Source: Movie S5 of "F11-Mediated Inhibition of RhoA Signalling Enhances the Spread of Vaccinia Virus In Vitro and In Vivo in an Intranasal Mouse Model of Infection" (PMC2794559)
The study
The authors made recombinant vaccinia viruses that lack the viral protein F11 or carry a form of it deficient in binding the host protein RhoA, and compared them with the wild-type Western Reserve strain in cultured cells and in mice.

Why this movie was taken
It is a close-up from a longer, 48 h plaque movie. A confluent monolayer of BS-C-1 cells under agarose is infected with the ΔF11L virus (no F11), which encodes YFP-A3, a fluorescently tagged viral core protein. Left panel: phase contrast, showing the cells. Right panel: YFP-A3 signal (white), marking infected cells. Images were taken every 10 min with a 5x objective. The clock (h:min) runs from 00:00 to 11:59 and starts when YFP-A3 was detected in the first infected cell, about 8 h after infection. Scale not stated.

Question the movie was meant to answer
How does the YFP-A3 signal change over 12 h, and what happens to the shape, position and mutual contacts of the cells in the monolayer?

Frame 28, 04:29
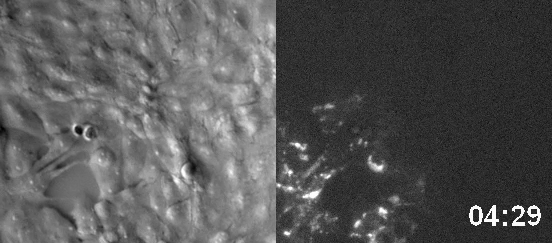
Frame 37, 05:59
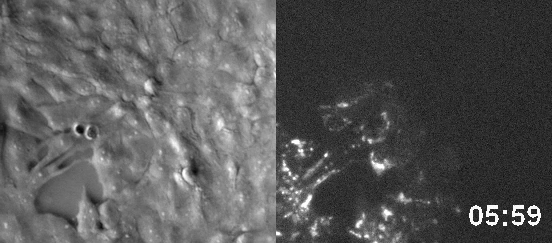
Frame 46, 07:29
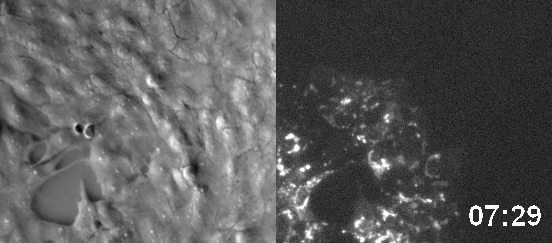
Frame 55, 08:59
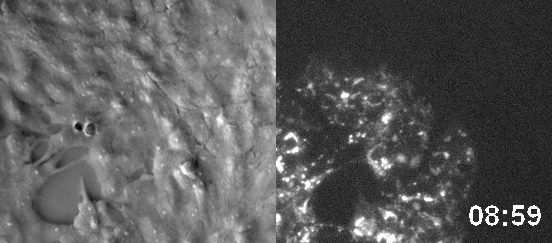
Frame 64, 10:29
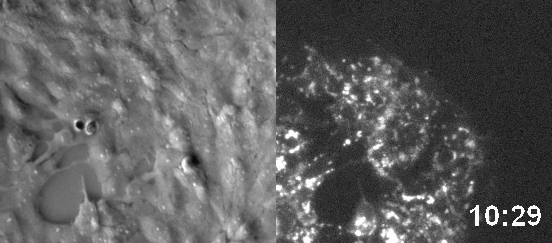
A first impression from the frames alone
Late-expression front advances through packed cells faster than repeated full replication cycles would suggest. Seen: after 04:00 the YFP-A3 edge moves outward almost continuously by about two lengths of the first cell, with new cells lighting up next to labelled ones. The first cell needed about 8 h after infection to show YFP-A3 (background). Known: wild-type vaccinia can outpace its replication cycle because early-infected cells repel superinfecting virions toward uninfected cells. Inference: this relay may still operate without F11, so reduced motility and contraction do not abolish stepwise spread. Staggered late expression from the inoculum remains an alternative.

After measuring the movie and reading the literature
Virus without F11 still outruns its replication cycle
In the one filmed plaque of vaccinia lacking F11, the edge of virus-producing cells crosses about one cell every 2 to 3.5 hours, faster than the 5 to 6 hours the virus needs to make new particles, and this is mostly not cells being carried outward.

Two limits come first. Only one plaque without F11 was filmed (close-up and overview are the same plaque), and no movie carries an early reporter or a repulsion mutant, so the proposed relay cannot be tested.

A vaccinia plaque grows when virus from one cell reaches the next. If every cell first had to make new virions, at 5-6 h, the edge would move one cell per 5-6 h. In 1 of 1 F11-less plaque it moves faster. In the close-up the edge gains 11-16 um/h after 04:00. In the overview the radius grows 14-16 um/h from 2 to 12 h and about 14 until 24 h, then about 10. The scale is inferred from camera and lens and agrees with the paper's plotted area. With cells 30-37 um apart this is one cell per about 2-3.5 h. The advance is not perfectly ordered: near the founder, onset is out of sequence on 3 of 6 rays.

Most of the movement is new cells switching on. Cells near the edge move outward by 9-12 px while the edge gains 64-94 px. Inoculum stagger is very unlikely after 4 h: one focus grows to about 600 um in an otherwise dark field, with two small spots at the very end. One or two first neighbours could still be inoculum-infected.

Across viruses, 2 of 3 plaques clearly beat the cycle over 2-12 h and 3 of 3 over 12-24 h. The exception is F11-VK early, at 2.9-5.2 h per cell.

The mechanism is inference. Repulsion of superinfecting virions is established for wild type and plausible here, since actin tails persist at reduced frequency. Virus passing beyond nearest neighbours without repulsion would draw the same front. So the observation is confirmed and the interpretation partly supported: cycle-outpacing spread occurred in this plaque without marked contraction or migration.

The source paper plots area (Fig. 3C) and stills (Fig. 4) and stresses slower spread without F11; in the passages read it does not compare speed with the cycle. Doceul 2012, the nearest paper opened, already argues that motility cannot explain rapid spread. What remains new is a speed for one F11-less plaque: a new case of a known kind.

A further lead, that F11 matters mainly after 12 h, is weak: wild type was already faster at 2 of 4 thresholds early. Doceul 2010 was not opened.

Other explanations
1. Long-range seeding without repulsion: released virus spreading beneath agarose, or tails and long cell extensions, reaches second and third neighbours. About 0.45 as sole mechanism; not separable here. Out-of-order onset on 3 of 6 rays suits it equally well, though cell retraction around the hole can also produce it.
2. Staggered late expression from the inoculum: about 0.03 for the front after 4 h. One focus in the frames checked (19, 37, 61), with only two small spots at the right edge by frame 73, and the same edge continued to about 600 um over 48 h. It may explain one or two cells lit within the first hour. Early-reporter state at clock zero, the reader's own refuting test, cannot be examined.
3. Faster late expression in cells receiving many virions: likely for the first ring, lit 1-3 h after the founder; a constant infection-to-label delay cannot create a sustained speed. About 0.05 as full explanation.
4. Labelled cells migrating or pushed: rejected as main cause, 10-19% of the gain, at most about 31%. WR cells move 45-55 px outward at the same radius.
5. Gain or threshold artefact: about 0.03.
6. Error in pitch or scale: pitch would have to be about twice that measured to bring the speed to one cell per 5 h in S2 before 24 h; about 0.05.

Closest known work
Nearest opened: PMC3709573 (Doceul 2012, by keyword). Vaccinia WR crosses one cell per 1.2 h, fourfold faster than replication predicts, through A33/A36 repulsion; virus-induced motility starts too late to explain it; Zwilling 2010 is cited for F11L in MVA restoring motility without changing plaque size. Same: edge outpaces replication and motility is dispensable. What is left as new: an edge speed per cell for one WR-strain dF11L plaque.
PMC3187608 (commentary, opened): same mechanism; F11 not found.
PMC2794559 (source, opened): dF11L spread as area only.
PMC3605287 (opened): A36 actin nucleation, release, super-repulsion; no F11 spread measure found.
PMC5425256 (opened): F11 contraction; no plaque speed found.
PMC10949515 (opened): no match for F11 or repulsion.
NOT opened: Doceul 2010 original (PMC4202693, seen as a reference), Handa 2013 and Irwin 2012 (references). Any may hold F11-deletion spread data.

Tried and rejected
Inoculum stagger (single focus); carriage by cell movement (an earlier attempt, a check, returned nothing); gain or threshold artefact. Phase autocorrelation gave no clear second peak for cell pitch, so blob counts were used. Per-cell onset could not be segmented in the packed monolayer. WR radius after about 26 h is invalid because the plaque leaves the frame. WR close-up area at late times is also unreliable because its display background darkens. Searches found no dF11L speed compared with the replication cycle, in titles and abstracts only.

